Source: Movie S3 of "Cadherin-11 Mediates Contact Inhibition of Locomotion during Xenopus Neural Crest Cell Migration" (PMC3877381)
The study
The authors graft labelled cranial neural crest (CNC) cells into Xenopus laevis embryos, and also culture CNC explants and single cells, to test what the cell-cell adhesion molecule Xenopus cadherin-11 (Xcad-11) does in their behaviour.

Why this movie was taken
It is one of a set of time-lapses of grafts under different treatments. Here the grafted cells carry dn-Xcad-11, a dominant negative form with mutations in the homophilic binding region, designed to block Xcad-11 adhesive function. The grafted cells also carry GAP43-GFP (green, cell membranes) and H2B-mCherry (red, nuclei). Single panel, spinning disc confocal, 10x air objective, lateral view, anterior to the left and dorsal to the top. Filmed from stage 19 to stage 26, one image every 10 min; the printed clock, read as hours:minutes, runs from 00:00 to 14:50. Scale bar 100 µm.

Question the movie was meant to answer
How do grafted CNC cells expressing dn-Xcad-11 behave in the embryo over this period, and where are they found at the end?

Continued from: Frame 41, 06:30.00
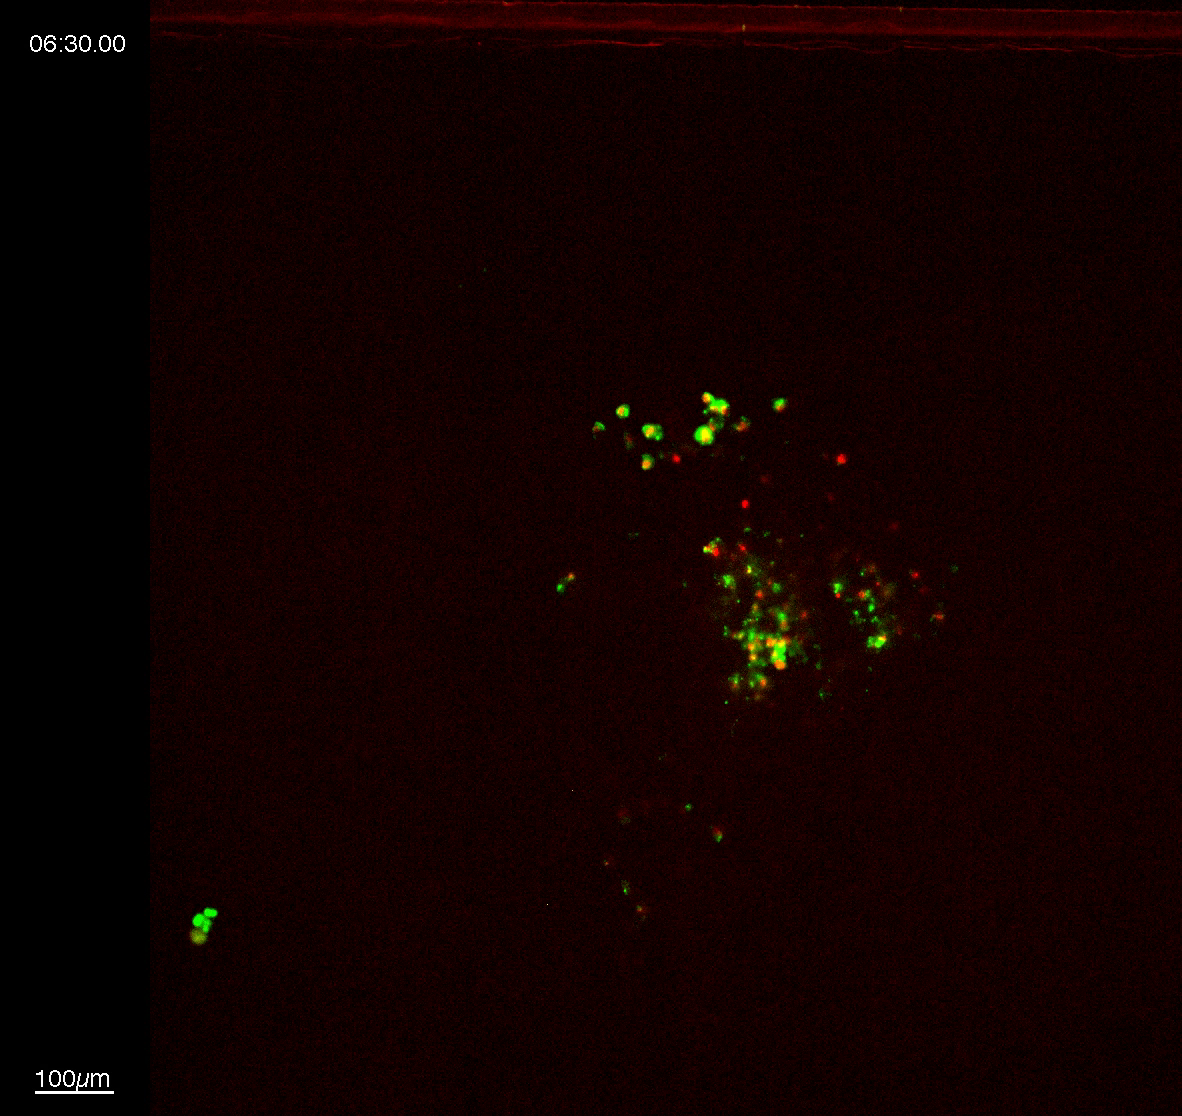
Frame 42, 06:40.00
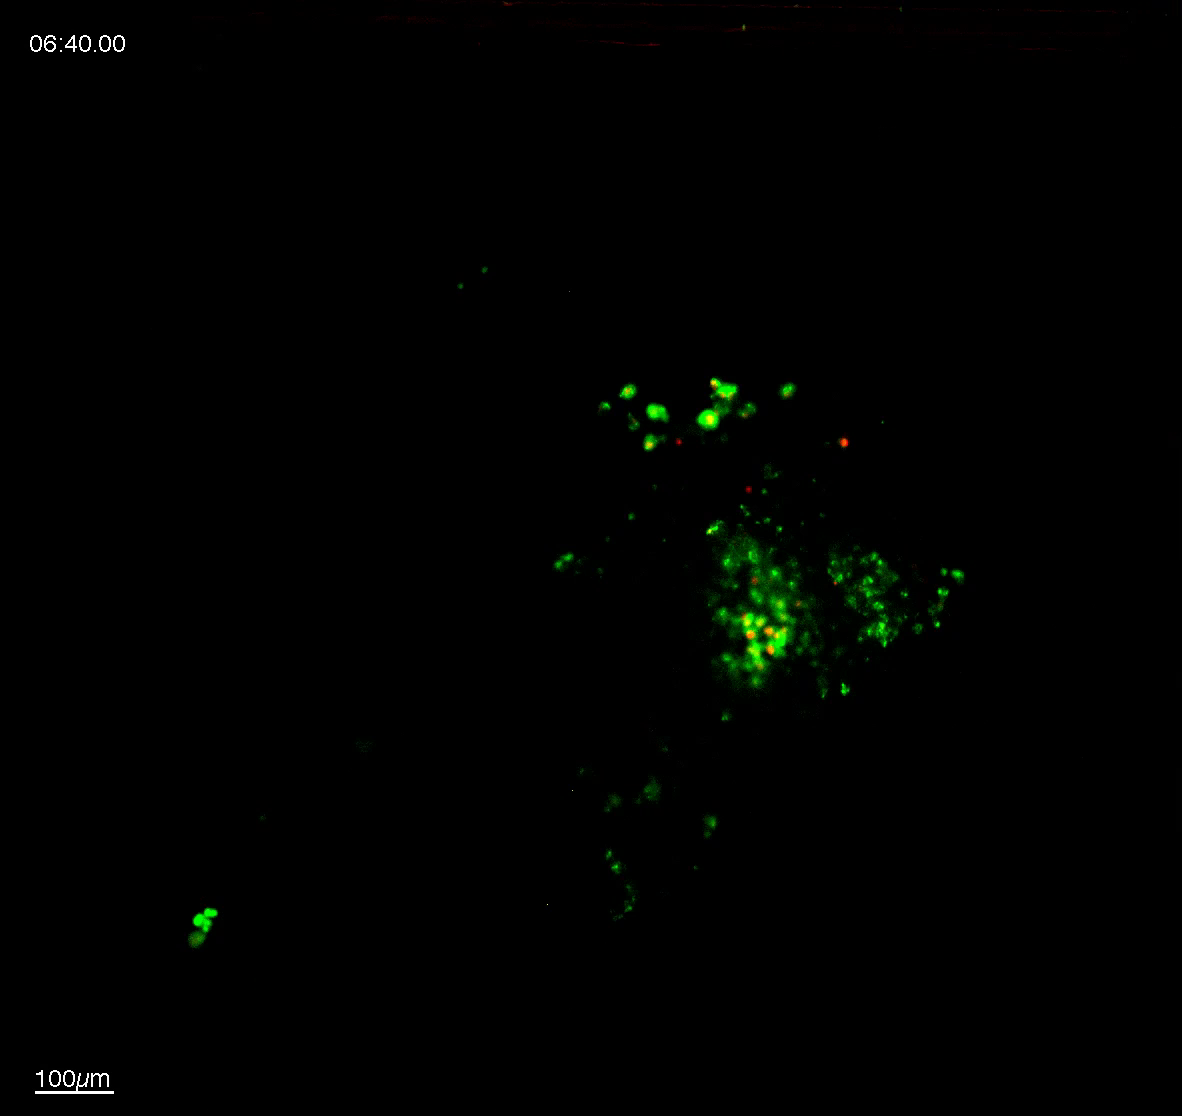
The grafted crest has not migrated measurably in these 10 min; the whole embryo has moved. The dorsal cells, the H2B-mCherry-bright spot, the anterior pair and the upper edge of the main mass all shift dorsally by about 20 to 25 µm, reversing the earlier drift. The dorsal cells also move slightly posteriorly and the ventral cells slightly anteriorly, as expected from a tilt of one to two degrees. The anteroventral cluster stays still, again consistent with it lying outside the embryo.

GAP43-GFP is now displayed more strongly and H2B-mCherry more weakly, so the apparent gain in labelled cells is not growth. It shows that the main mass is still a continuous, crowded population about 200 µm long, which corrects the looser, punctate impression at 06:30. The posterior group is likewise a broad patch, with a few outlying cells that H2B-mCherry already hinted at. Several dim ventral cells persist, scattered and not joined to the mass by any visible stream.

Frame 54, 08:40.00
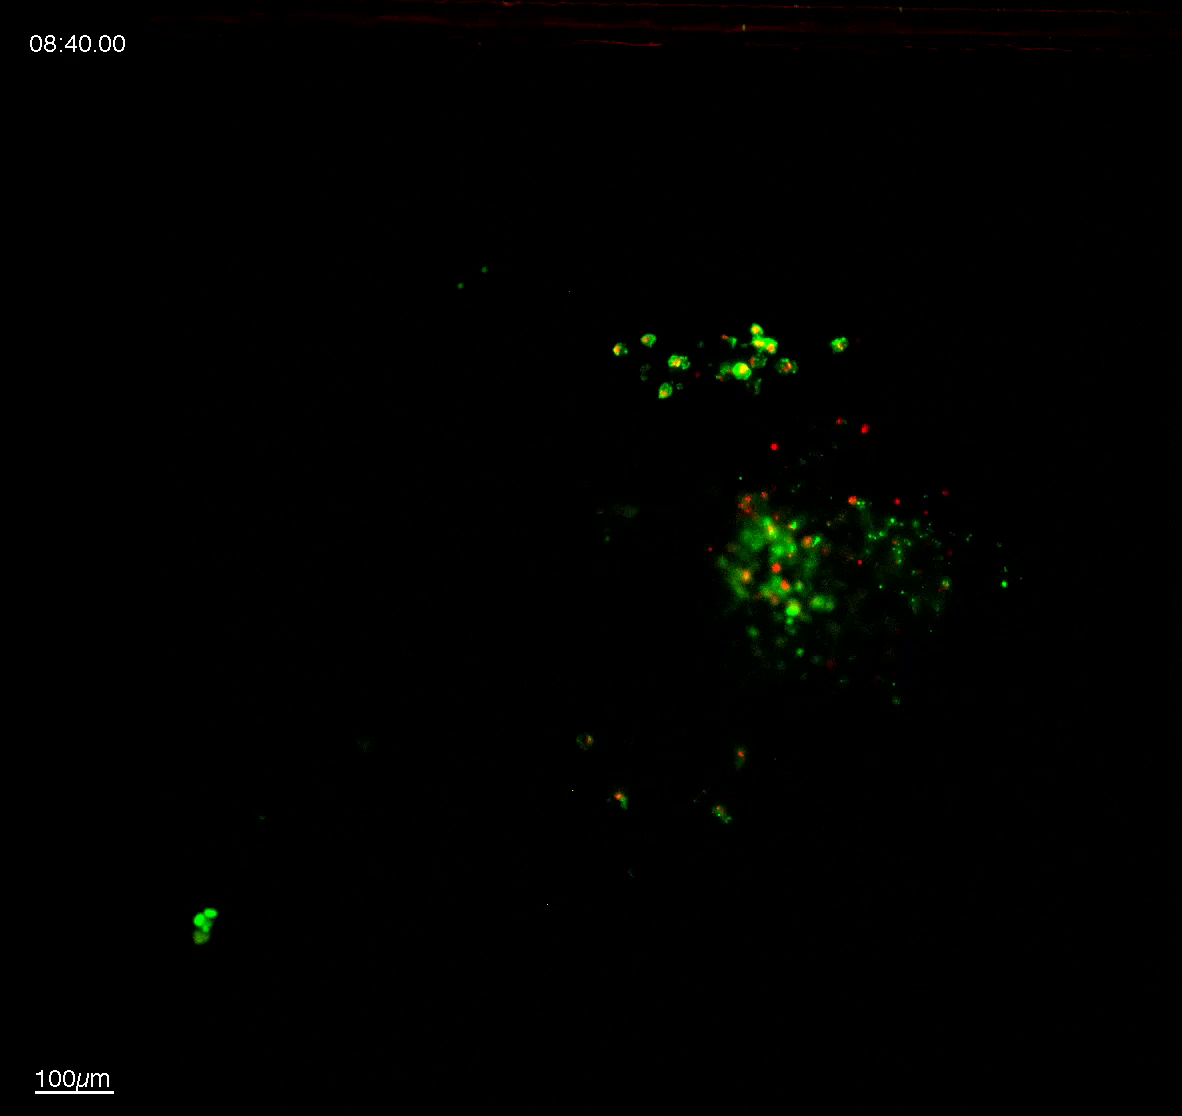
Most grafted crest sends out no ventral stream, while the host tissue carrying it is probably elongating. The dorsal cells move about 55 to 75 µm dorsally, more than half of it by 08:00, and the main mass follows incompletely, ending roughly 25 to 40 µm farther from each of them. A tilt would not change these distances, so the mass is either moving slowly ventrally as a group or being drawn away as the tissue stretches dorsoventrally. The dorsal row also spreads evenly along the anteroposterior axis, by about 20% (from 245 to 290 µm). Such proportional spacing suggests cells passively carried apart as the embryo lengthens, rather than dispersing independently.

About five ventral cells can be followed from 07:00. They remain separate and mostly lag the dorsal shift by roughly 20 to 50 µm, much like the mass, so stretching explains this as well as migration does.

The posterior group loosens, and by 07:40 labelled cells bridge its gap to the main mass; it then dims into scattered puncta. Spreading is possible, but changing focus and display prevent a firm claim of lost cohesion. H2B-mCherry spots dorsal to the mass lack clear GAP43-GFP outlines, so they could be dim-membraned cells or debris from dead ones.

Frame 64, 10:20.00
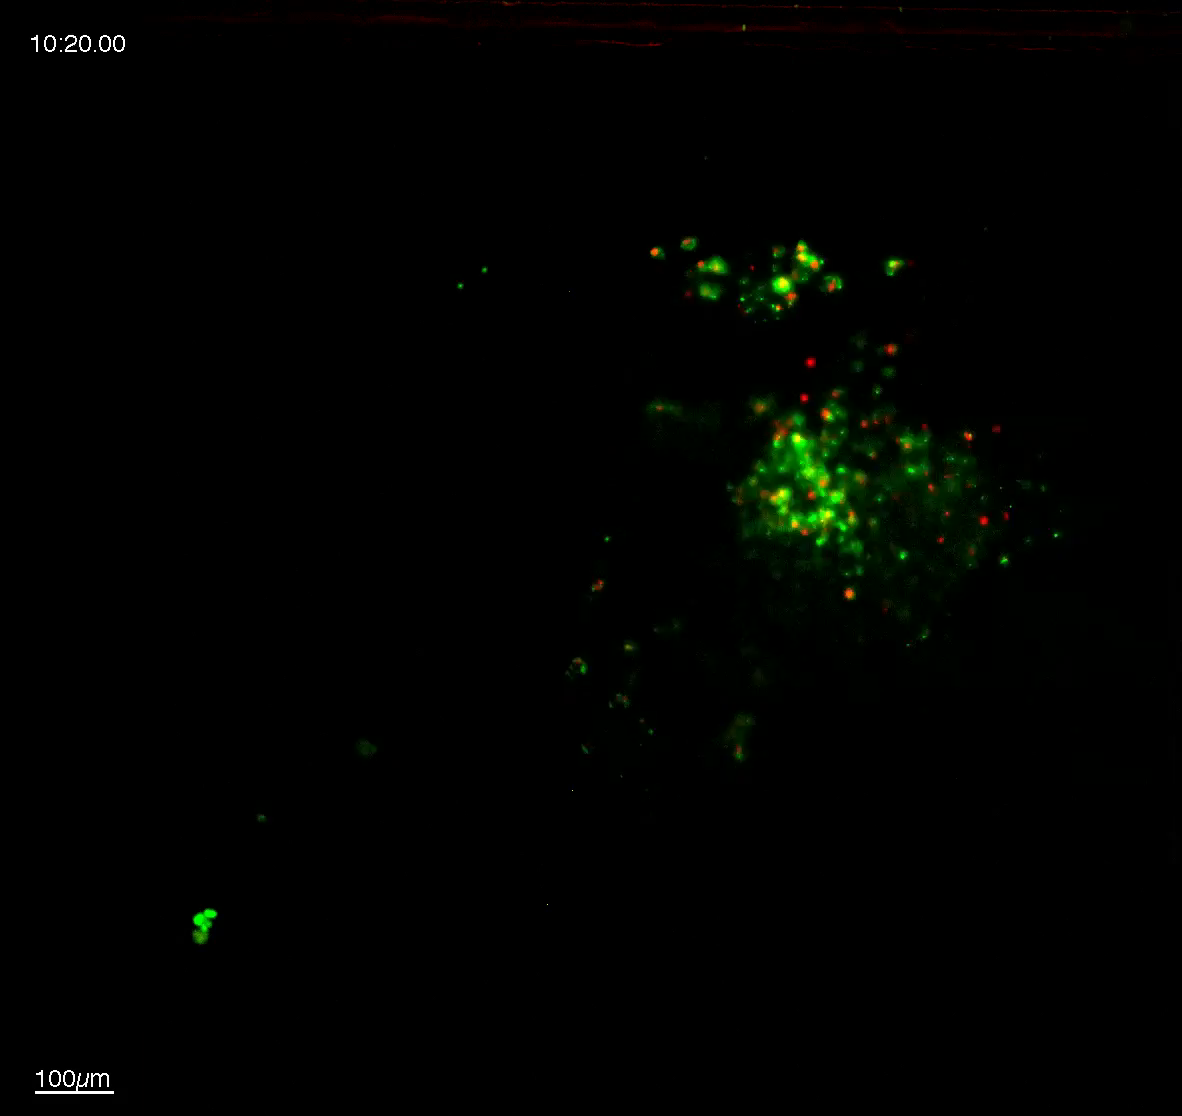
The main graft still sends out no ventral stream; the embryo carries most of it passively. The dorsal cells move about 100 to 125 µm dorsally and 50 to 70 µm posteriorly, and the main mass follows but loses another 15 to 20 µm on them, continuing its slow separation. An H2B-mCherry-bright cell at its ventral edge, followed from 09:10, behaves likewise. A turn of about three degrees explains most of the anterior ventral cells' lag. The lowest posterior ventral cell lags by some 20 to 35 µm and looks elongated dorsoventrally, so crawling or tissue stretching is possible. The dorsal row lengthens by another 7% or so, consistent with continued embryo elongation.

The posterior group again forms a crowded patch joined to the main mass. It had already filled in by 09:00, so its earlier dimming to puncta was probably focus or display, not dispersal. Faint GAP43-GFP now accompanies some H2B-mCherry spots dorsal to the mass, which favours dim cells over debris there. Fine GAP43-GFP puncta around one dorsal cluster could mark fragmenting cells, but this is tentative.

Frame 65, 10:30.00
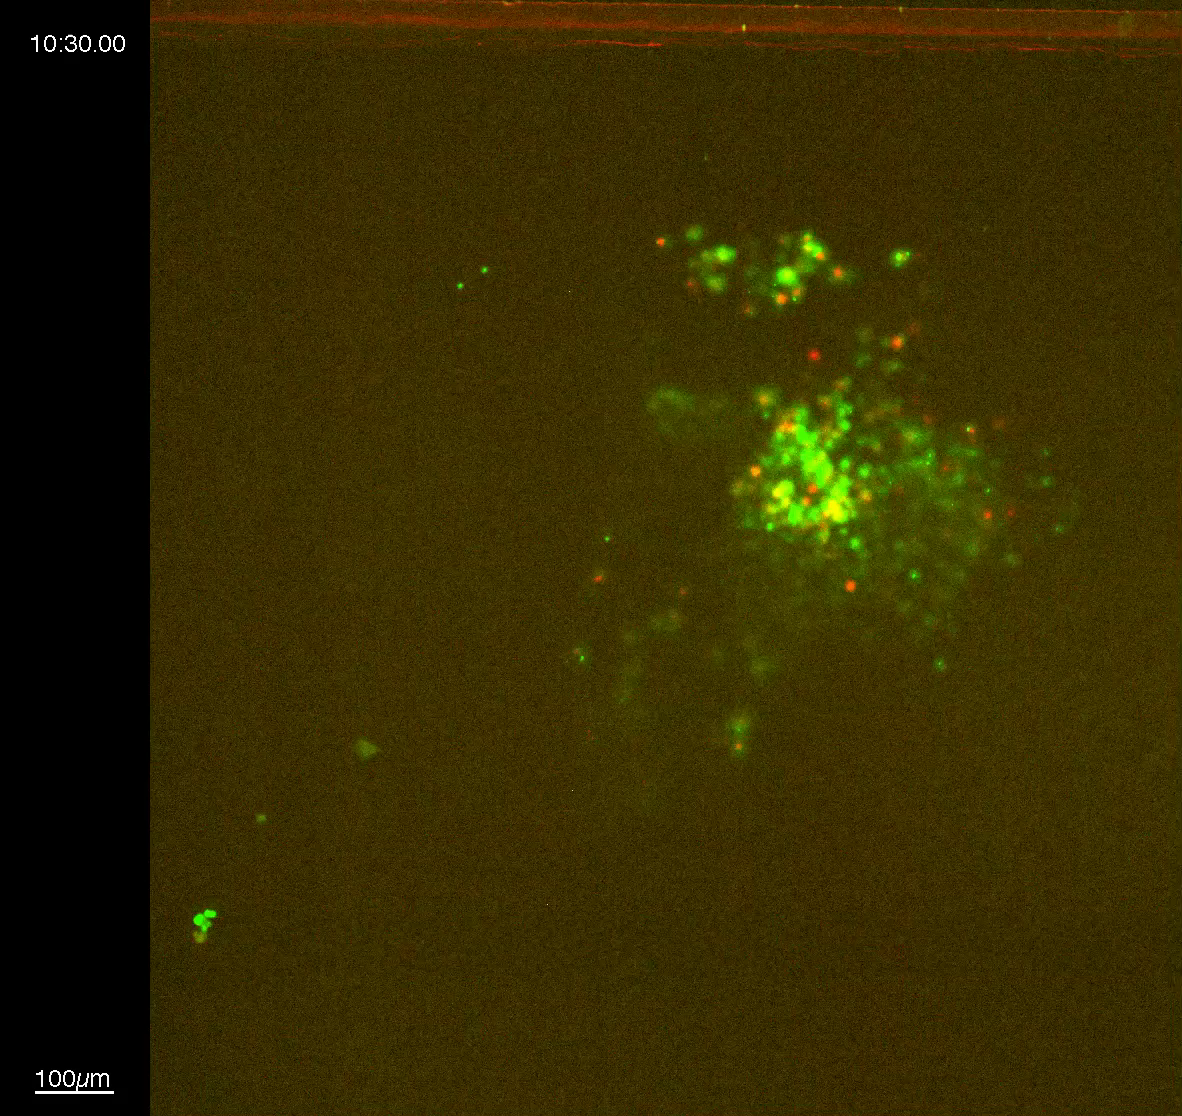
The grafted crest does not migrate measurably in these 10 min; the embryo carries it dorsally. The dorsal cells, the H2B-mCherry-bright spot, the cell at the mass's ventral edge and the traceable ventral cells all move about 9 to 14 µm dorsally, with a slight posterior shift dorsally, so a small drift and tilt suffice. The anteroventral cluster stays still.

The display is much brighter and the focus slightly different, so newly evident signal is not new cells. It does suggest that dim, probably deeper GAP43-GFP-labelled cells lie ventral to the main and posterior masses, including a few patches toward the lowest ventral cell, but they form no ordered stream. That lowest cell now looks like two bodies, only the lower with a clear nucleus, which weakens my earlier reading of it as one elongated, crawling cell. The fine puncta around the dorsal cluster have mostly blurred away, so cell fragmentation there remains unconfirmed.

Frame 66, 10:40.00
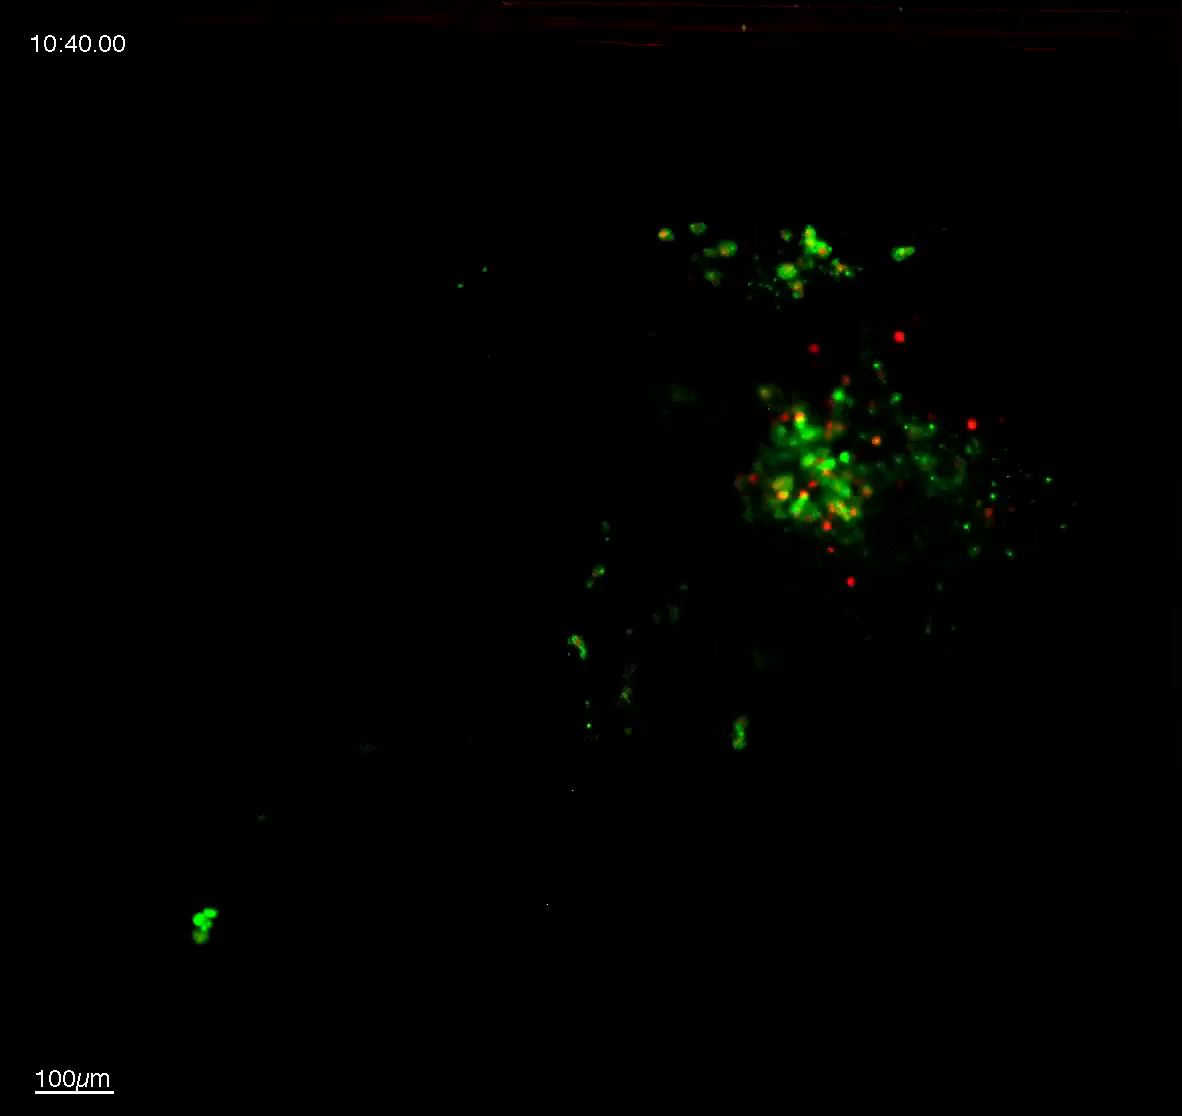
The grafted crest makes no measurable migratory advance in these 10 min; the embryo carries it slightly dorsally. The dorsal cells, the H2B-mCherry-bright spot and the cell at the main mass's ventral edge all rise together by about 6 to 8 µm, and most traceable anterior ventral cells keep pace. The lowest posterior ventral pair barely moves, a lag too small to count as crawling.

Sharper focus and a darker display resolve GAP43-GFP outlines in the main mass, where the cells remain crowded together. The dim ventral haze largely drops below the display, so its loss is not cell loss. Anteriorly, the ventral cells now appear as two sparse dorsoventral rows of small bodies and puncta, possibly scattered cells along a shared route, but no labelled bridge joins them to the mass. The lowest pair again looks like one elongated body, so one cell or two touching cells remain possible. The fine puncta around the dorsal cluster return, so they had probably only blurred; cell fragmentation there becomes plausible again.

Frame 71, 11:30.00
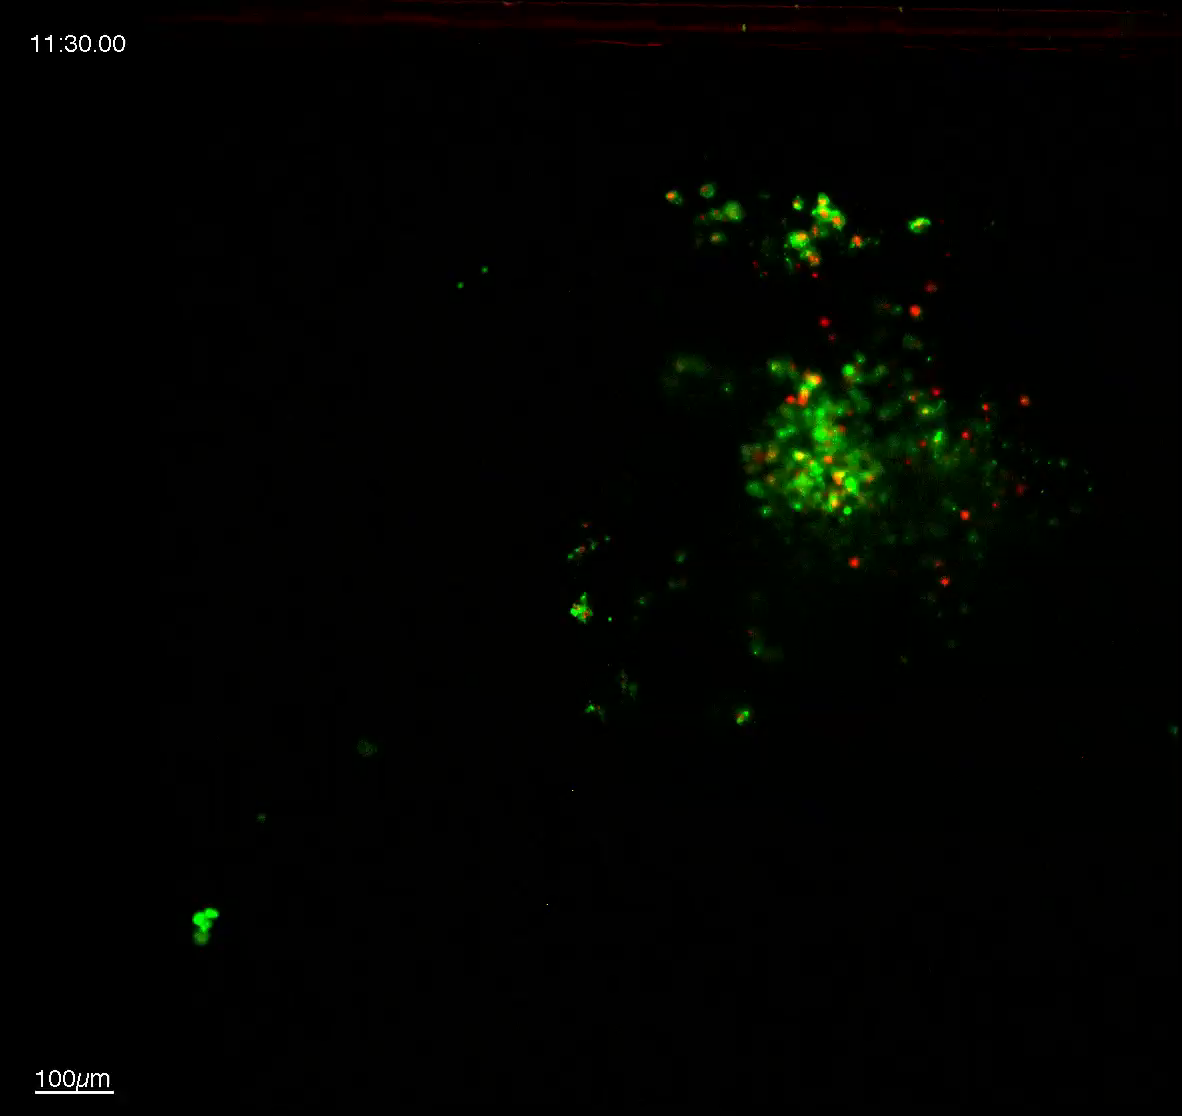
The main mass of grafted crest still does not advance ventrally; the embryo carries it steadily dorsally. The dorsal cells rise about 37 to 48 µm, the anterior ones most, while drifting 12 to 21 µm posteriorly, which fits a tilt of about two degrees plus drift. The mass follows at nearly its former size and stays crowded, so dn-Xcad-11 has not dispersed it.

The brightest anterior ventral cell nearly keeps pace. The cell at the mass's ventral edge lags by about 15 µm and the lowest posterior ventral pair by about 20 µm, even allowing for the tilt. Dorsoventral tissue stretching or slow crawling could explain this. That pair dims, then reappears as one compact body, so my elongated shape was not lasting; rounding or loss of one cell from focus are both possible.

H2B-mCherry nuclei appear ventral to the posterior group, but brighter display or focus could reveal cells already there. They form no stream.

